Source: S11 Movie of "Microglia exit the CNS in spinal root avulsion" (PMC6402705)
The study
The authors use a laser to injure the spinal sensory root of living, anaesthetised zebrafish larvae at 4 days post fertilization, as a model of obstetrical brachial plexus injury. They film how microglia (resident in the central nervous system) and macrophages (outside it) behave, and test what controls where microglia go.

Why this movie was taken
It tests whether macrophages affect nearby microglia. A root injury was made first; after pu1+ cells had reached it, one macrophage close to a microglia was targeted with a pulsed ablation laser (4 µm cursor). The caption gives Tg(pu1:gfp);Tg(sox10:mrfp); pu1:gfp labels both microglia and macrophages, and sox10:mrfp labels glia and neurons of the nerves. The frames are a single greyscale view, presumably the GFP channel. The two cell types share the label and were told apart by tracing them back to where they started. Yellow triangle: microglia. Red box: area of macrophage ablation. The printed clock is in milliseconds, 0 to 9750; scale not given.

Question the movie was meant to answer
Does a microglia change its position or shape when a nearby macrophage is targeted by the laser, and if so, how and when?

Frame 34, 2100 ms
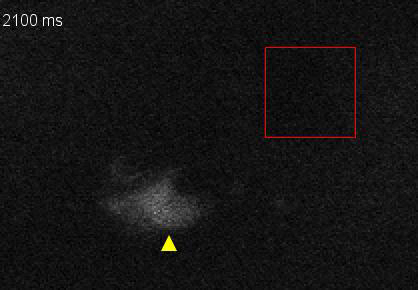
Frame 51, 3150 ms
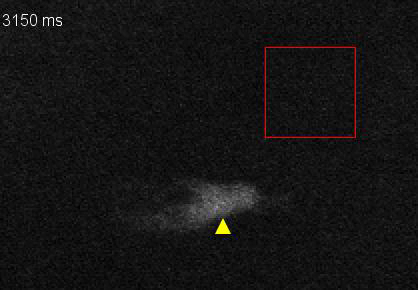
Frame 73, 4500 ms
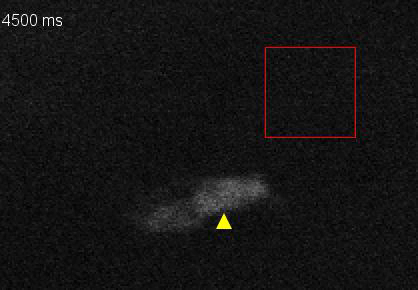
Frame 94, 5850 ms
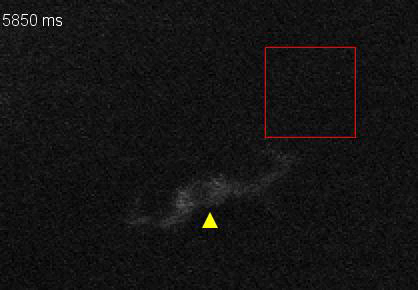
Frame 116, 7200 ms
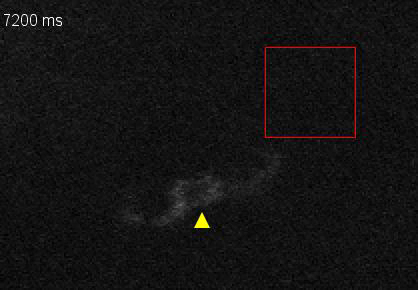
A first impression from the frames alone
A bulky GFP-filled mass moves into the leading process and then returns or empties, while the cell keeps its reach. Seen: at 4650 ms most signal lies in the front half of the body. By 4950 ms a large ovoid bulb sits at the end of an extension aimed at the site. It separates from the body by a thin neck at about 5250 ms, fades by 5550 ms and leaves a thin strand at 5850 ms, while signal again sits mainly in the body. Inference: this could be a failed body or nuclear translocation, in which the cell tries to move its bulk through and is pushed back. It could also be a bulb-tipped phagocytic process sampling debris, or a pulse of cytoplasm. Passage of a tilted cell through focus is the main alternative, because the whole cell dims over the same frames.

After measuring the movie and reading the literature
Glowing bulge near laser hit: probably passive movement
In one filmed microglia, about 2.7 seconds after the laser removes a macrophage, the bright front half jumps about 5 µm toward the site, looks like a bulb on a neck and fades within a second. The light does not go back to the cell body and the jump is hundreds of times too fast for crawling, so tissue movement through the focal plane is the likeliest, but unproven, cause.

This is one event in one cell. The tests that would settle its cause (fast z-stacks, nuclear and membrane markers, a nearby tissue landmark, a same-speed control) do not exist here, and one argument that I first used has not held up. The conclusion is therefore a likely, unproven, passive or optical cause.

What is seen is firm. About 2.7 s after the macrophage disappears, signal in the region at the edge of the vacated site rises from 10k to 57k between two images 150 ms apart, against noise near 2k. The bright front half of the microglia moves forward while the rear stays nearly in place, leaving a neck. A measure independent of brightness agrees, with steps of 37 and 27 px.

The reported return is not seen. Bulb and body both lose signal, the whole cell falls from 182k to 72k, and the body gains nothing. The bulb is lost from view; it does not flow back. The outline that remains is sharper, which fits a different optical section, or a cell that has lost GFP. No halo of escaped GFP was found, but a dilute one could be missed.

Speed argues against active movement: about 30 µm/s using a scale that I estimated from Fig 4E, against 2.7 µm/min for zebrafish spinal microglia after laser injury. The movie is also unsteady: an unrelated object leaves at the laser hit and comes back seconds later, and background texture breaks and drifts.

Several measurements do not help the passive reading. The background shows no whole-field step at the bulb; six of seven patches are quiet, and one just above the bulb is raised (z 5.5). Movement must therefore be local, if it is movement. Relaxation times after the laser and after the bulb are compatible but vary from 0.3 to 1 s with window and measure, so their similarity is not evidence of a shared mechanism. A trigger is not visible; repeated pulses are in the protocol, but a later pulse is conjecture.

A nucleus in the bulb is unlikely because a dark hollow stays in the body, though it may be a vacuole. Bulb-tipped processes are ordinary in these microglia, in S5 and S10 and in print, over minutes.

The passages read report movement 'within seconds', and Fig 4E skips the bulb. For this cell, fast displacement toward the site should not be read as migration without depth data.

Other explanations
1. Laser-caused bleb or membrane rupture with GFP loss (about 15%). For: one-way loss from bulb and body, leaving a sharp thin outline. Against: no halo, rings 4-45 px away stay near baseline, within noise of about 0.4-0.5 grey level; fast 3D dilution could hide it. Not excluded. Needs a membrane or viability dye: not available.
2. Pure optical change without real movement (included in the 65% family). For: dimming of the whole cell. Against: front displaced with rear fixed, signal conserved at first (168k to 182k), no background step in 6 of 7 patches.
3. Bulb-tipped phagocytic process (about 8%). For: known in zebrafish spinal microglia; similar shapes in S5 and S10. Against: those last minutes; here the bright front half itself moves; no cargo marker.
4. Failed cell-body or nuclear translocation (about 5%). For: front mass, neck, retreat. Against: speed, no signal returned to body, and a dark hollow in the body at 5100-5400 ms while the bulb is out in front. The hollow may be a nucleus or a vacuole, so this is suggestive only. Needs a nuclear marker: not available.
5. A second pu1+ cell passing (about 5%). Against: continuity with the front half and initial conservation of signal.
Remainder: unknown.

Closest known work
Nearest opened: PMC4553390, UV laser ablation in zebrafish spinal cord; bulbous-tipped microglial processes extend and retract over minutes, bulbous protrusions carry phagocytic cups, 2.7 µm/min after ablation. Same animal, region and shape; hundreds of times slower. What is left as new: only the sub-second timing, in one event.
PMC6402705 (source; passages and figures opened): same movie, rapid shift toward the ablated macrophage; bulb not mentioned.
PMC9674339 (opened): brain microglia form phagosomes at tips of long branches, some attempts abort; centrosome about 2 µm/min. Differs in timescale and in what moves.
PMC10366990 (opened): tissue recoil after laser cuts in Drosophila embryos. Same idea of passive recoil; other tissue, and no delayed second event in the passages read.
PMC7403306 (abstract opening only): laser cavitation in hydrogels.

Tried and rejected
Matching relaxation times as proof of passive material: withdrawn, values depend on window and measure. Whole-field shift at the bulb: no step in correlation or in 6 of 7 patches, one patch z 5.5; the test sees the laser hit but can miss a small refocus. Duplicate or spliced frames: duplicates are only frame-rate padding. Bleaching: flat levels before and after. Saturation: peak at most about 164 of 255 during the bulb. GFP halo: none, low power. Tip tracking by threshold: unreliable before 4200 and after 7350 ms, so only 4500-7350 ms was used, apart from single points where the tail breaks up. One registration failed for a software reason and was redone. Published microglial body translocation: none found in one search.

